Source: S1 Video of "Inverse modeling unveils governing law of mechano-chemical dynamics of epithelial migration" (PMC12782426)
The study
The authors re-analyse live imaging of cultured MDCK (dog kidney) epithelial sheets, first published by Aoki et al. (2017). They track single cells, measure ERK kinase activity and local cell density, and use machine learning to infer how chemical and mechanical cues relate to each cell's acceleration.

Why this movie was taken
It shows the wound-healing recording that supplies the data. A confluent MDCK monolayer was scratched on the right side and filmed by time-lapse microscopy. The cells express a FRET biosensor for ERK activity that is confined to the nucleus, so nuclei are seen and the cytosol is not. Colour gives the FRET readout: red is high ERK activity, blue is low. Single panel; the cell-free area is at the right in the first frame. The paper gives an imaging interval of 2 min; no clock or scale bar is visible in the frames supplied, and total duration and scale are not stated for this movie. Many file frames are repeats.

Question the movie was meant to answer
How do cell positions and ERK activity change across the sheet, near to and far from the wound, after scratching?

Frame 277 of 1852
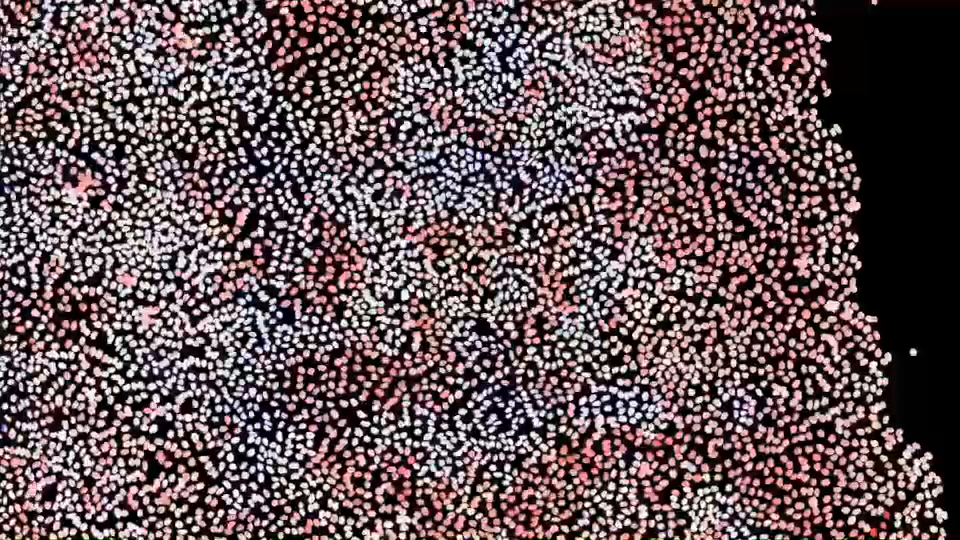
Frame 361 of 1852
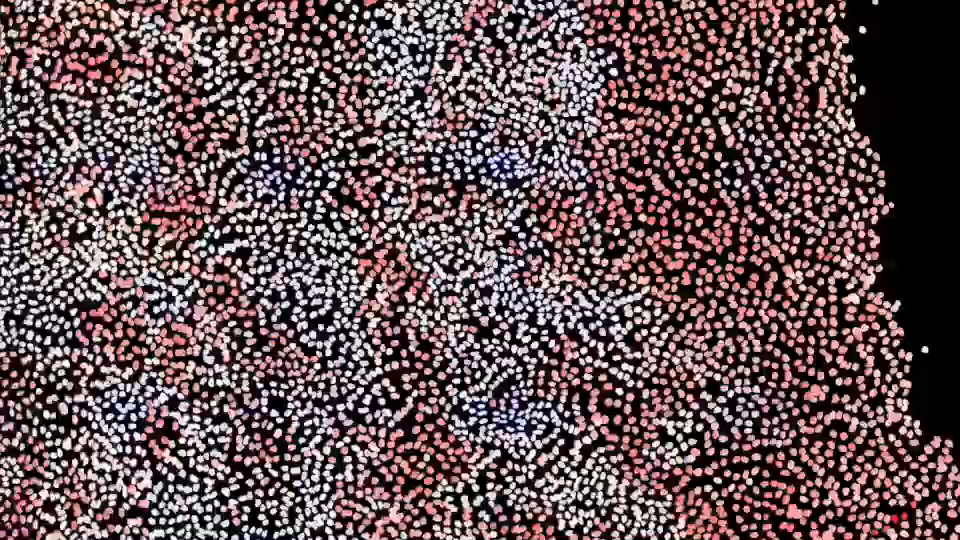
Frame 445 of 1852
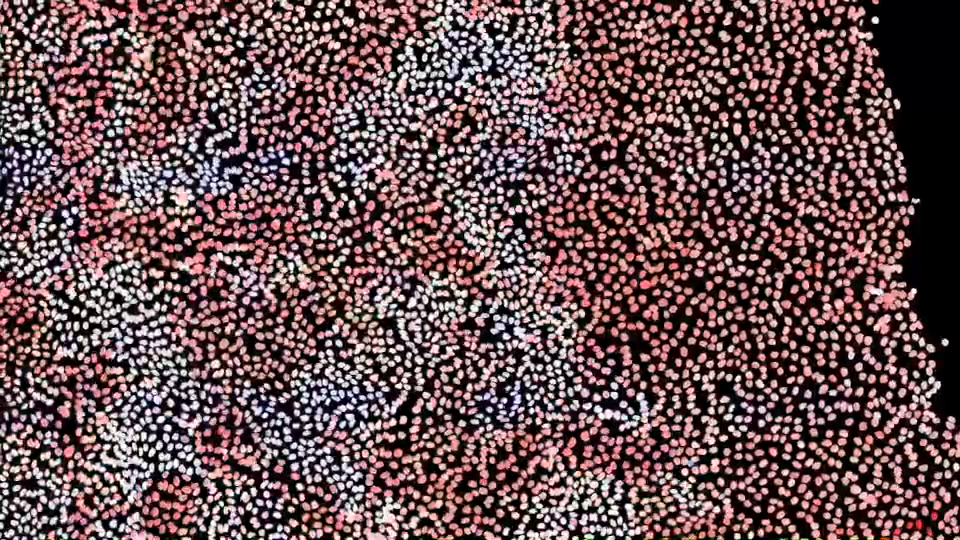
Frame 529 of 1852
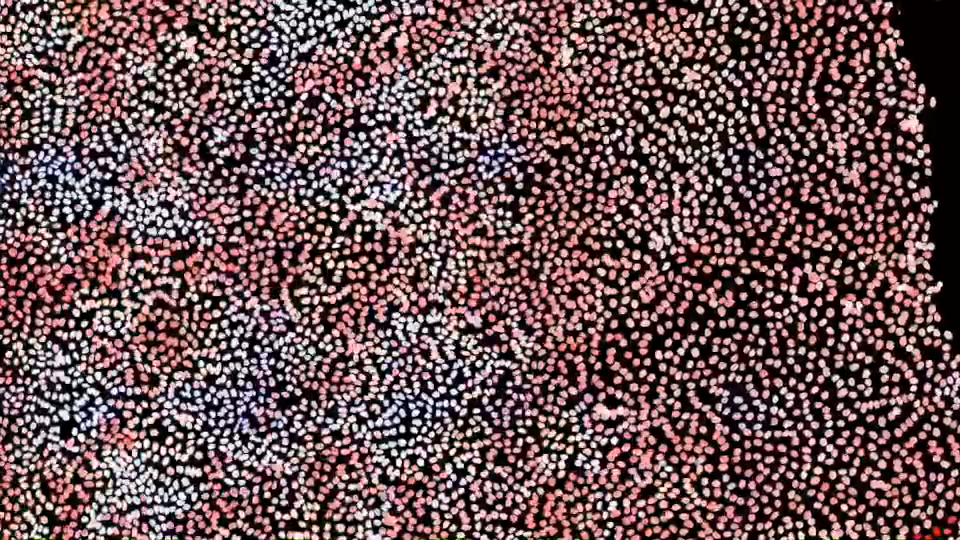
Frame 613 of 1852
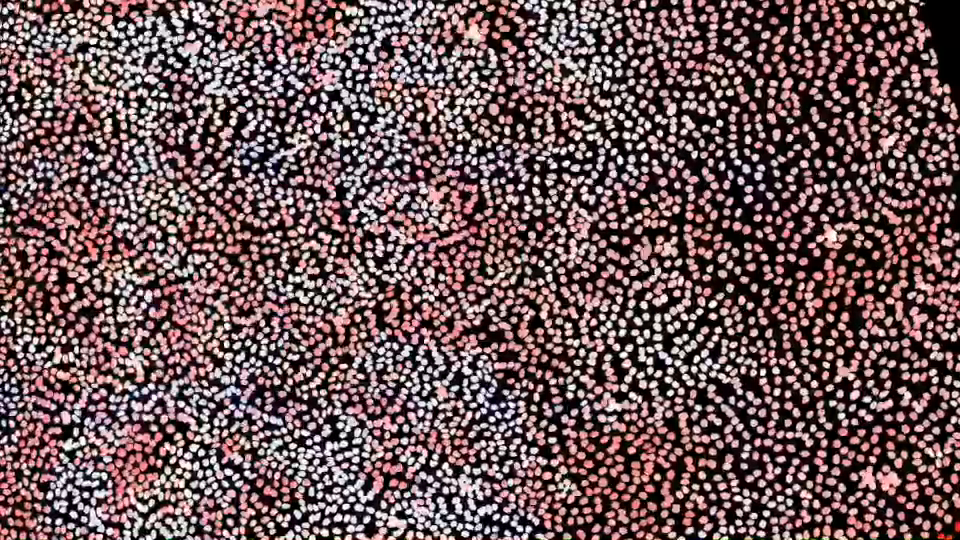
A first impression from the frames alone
Successive ERK waves become narrower and much faster. Seen, using the estimates in my notes: the first active zone extended inward by about four nuclear widths over frames 361-445. The second crest moved about ten over 1137-1293. Narrow lower-sheet bands moved nearly twenty over 1549-1633 and about thirty over 1633-1717. The early zone is many cells deep, while the late bands are only a few cells deep. Cells in the late bands hardly move. Inference: the sheet may have become easier to excite or better coupled after the first thinning, or relay may have changed from slow stretch-by-migration to a faster contraction or ligand relay. The late bands could also be phase waves, meaning cells already oscillating with staggered timing, which need no relay at that speed.

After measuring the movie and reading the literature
Slow and fast ERK waves coexist, without steady acceleration
In one movie of a healing kidney-cell sheet, two broad ERK fronts move slowly inward while narrow ripples run about three times faster from early on, so the late fast bands look like a second, long-present kind of wave, not slow waves that sped up.

When a sheet of MDCK cells is wounded, ERK activity spreads inward while cells move outward. The first reader saw waves growing narrower and much faster and suggested a tissue that becomes easier to excite. The late bands are real. Steady acceleration is not supported.

The deciding tests, barriers, blocked ligand release and repeat wounds, cannot be run on one pseudo-colour movie. One measurement also speaks for the reader: nearer the wound (x480-800), inward speed was higher late than at frames 350-700 in 11 of 13 height strips. That early window contains the first slow front. Against frames 700-1100, late speed was higher in only 1 of 13 strips; without slow windows, in 4 of 11, though that cut is partly circular.

I built space-time plots of an ERK index after removing flicker and the fixed illumination grid. Two broad ERK-high fronts move inward, at about frames 250-540 and 1000-1450. Median crest speeds are 0.61 px per file frame (4 of 6 strips trackable) and 0.60 (6 of 6); a second method gives 0.96 then 0.67. The second front is narrower, but the first merges with the edge zone.

Narrow ripples cross the interior from about frame 350. Their inward speed is 2.08, 2.08, 2.00 and 2.04 in four windows, with synthetic waves correctly recovered; late is faster in 6 of 13 strips. In the lower sheet, where the reader saw the rise, it is 2.50 early and 2.27 late. Fast ripples run within the second front's window in 13 of 13 strips. The reader thus compared slow fronts early with ripples late. Individual crest tracking was poor, half of 12 failing, and its three late fits alone look faster. More interior waves run inward later: 60, 58, 77, 68%.

The slow fronts follow mechanics: stretching precedes ERK in 9 of 9 strips for each front, while velocity matches in 9 of 9 for the second and 6 of 9 for the first. Ripples also carry small movements. These are correlations; cause is untested, and phase waves are not excluded.

The nearest opened paper, PMC8548211, reports leader-to-follower MDCK waves and random-direction waves farther away. Parallel mechanical waves are also published. Source Figs 1-6 plot no measured ERK kymograph; S1 Fig b does by its legend but could not be opened.

What is left is modest: two ERK speeds, about threefold apart, in one sheet without scale.

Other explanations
A. Waves accelerate because the sheet becomes more excitable. For: 11 of 13 strips at x480-800 faster late than at 350-700; three late crests at 1.9-3.8; stronger ERK-velocity correlation late (0.42 vs 0.17, different regions). Against: 6 of 13 strips in the interior; lower sheet 2.50 to 2.27; late faster than 700-1100 in only 1 of 13 strips at x480-800; front 2 not faster than front 1. About 0.12.
B. One-time switch from slow stretch relay to fast relay. Against: ripples are present by frames 350-700 and share the front-2 window in 13 of 13 strips. About 0.05; two coexisting relays stay possible.
C. Late bands are phase waves. For: repeated crests. Against, weakly: autocorrelation peaks <=0.15; velocity and density travel with them. The deciding barrier or perturbation test cannot be run. Compatible with two classes; about 0.15 for the ripples.
D. Tile or playback artefact. Fixed blue grid every 240 px and whole-frame flashes before about frame 300; slanted bands cross tile borders after correction and pacing is even. About 0.03.
E. Lower-sheet geometry only: rejected, late inward ripples also occur in the upper half (181 windows, median 2.38).

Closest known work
Nearest: PMC8548211 (opened): MDCK ERK waves from leader to follower cells, waves in random directions remote from leaders, and cited stretch-induced waves. Same: ripples, mixed directions. Differs: its speed comparison is between cell lines, not over time. PMC12377714 (opened): cites ERK waves at 2 µm/min with 30 min width and parallel mechanical and chemical waves; our movie has no scale, so speeds cannot be matched. PMC7892579 (opened): same group's scratch assay with a kymograph and a sustained edge zone; two speeds not separated in passages read. PMC5990758 (opened): backward velocity waves, faster at lower density; no ERK in passages returned. Left as new: only the explicit separation of two ERK speeds in one sheet, from one movie. Hino 2020, Aoki 2017 and Boocock theory were not opened.

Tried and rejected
Acceleration between broad fronts. Acceleration of interior ripples (6 of 13 strips). Acceleration at x480-800: present against 350-700 (11 of 13) but not against later baselines (1 of 13, 4 of 13), and gone without slow windows (4 of 11). Lower-sheet-only bands. Uneven playback, apart from one jolt. A clean period was not found. Ridge tracking failed or ran wrong for 6 of 12. Not runnable: barrier test, ligand block, raw ratio data, repeat movies.

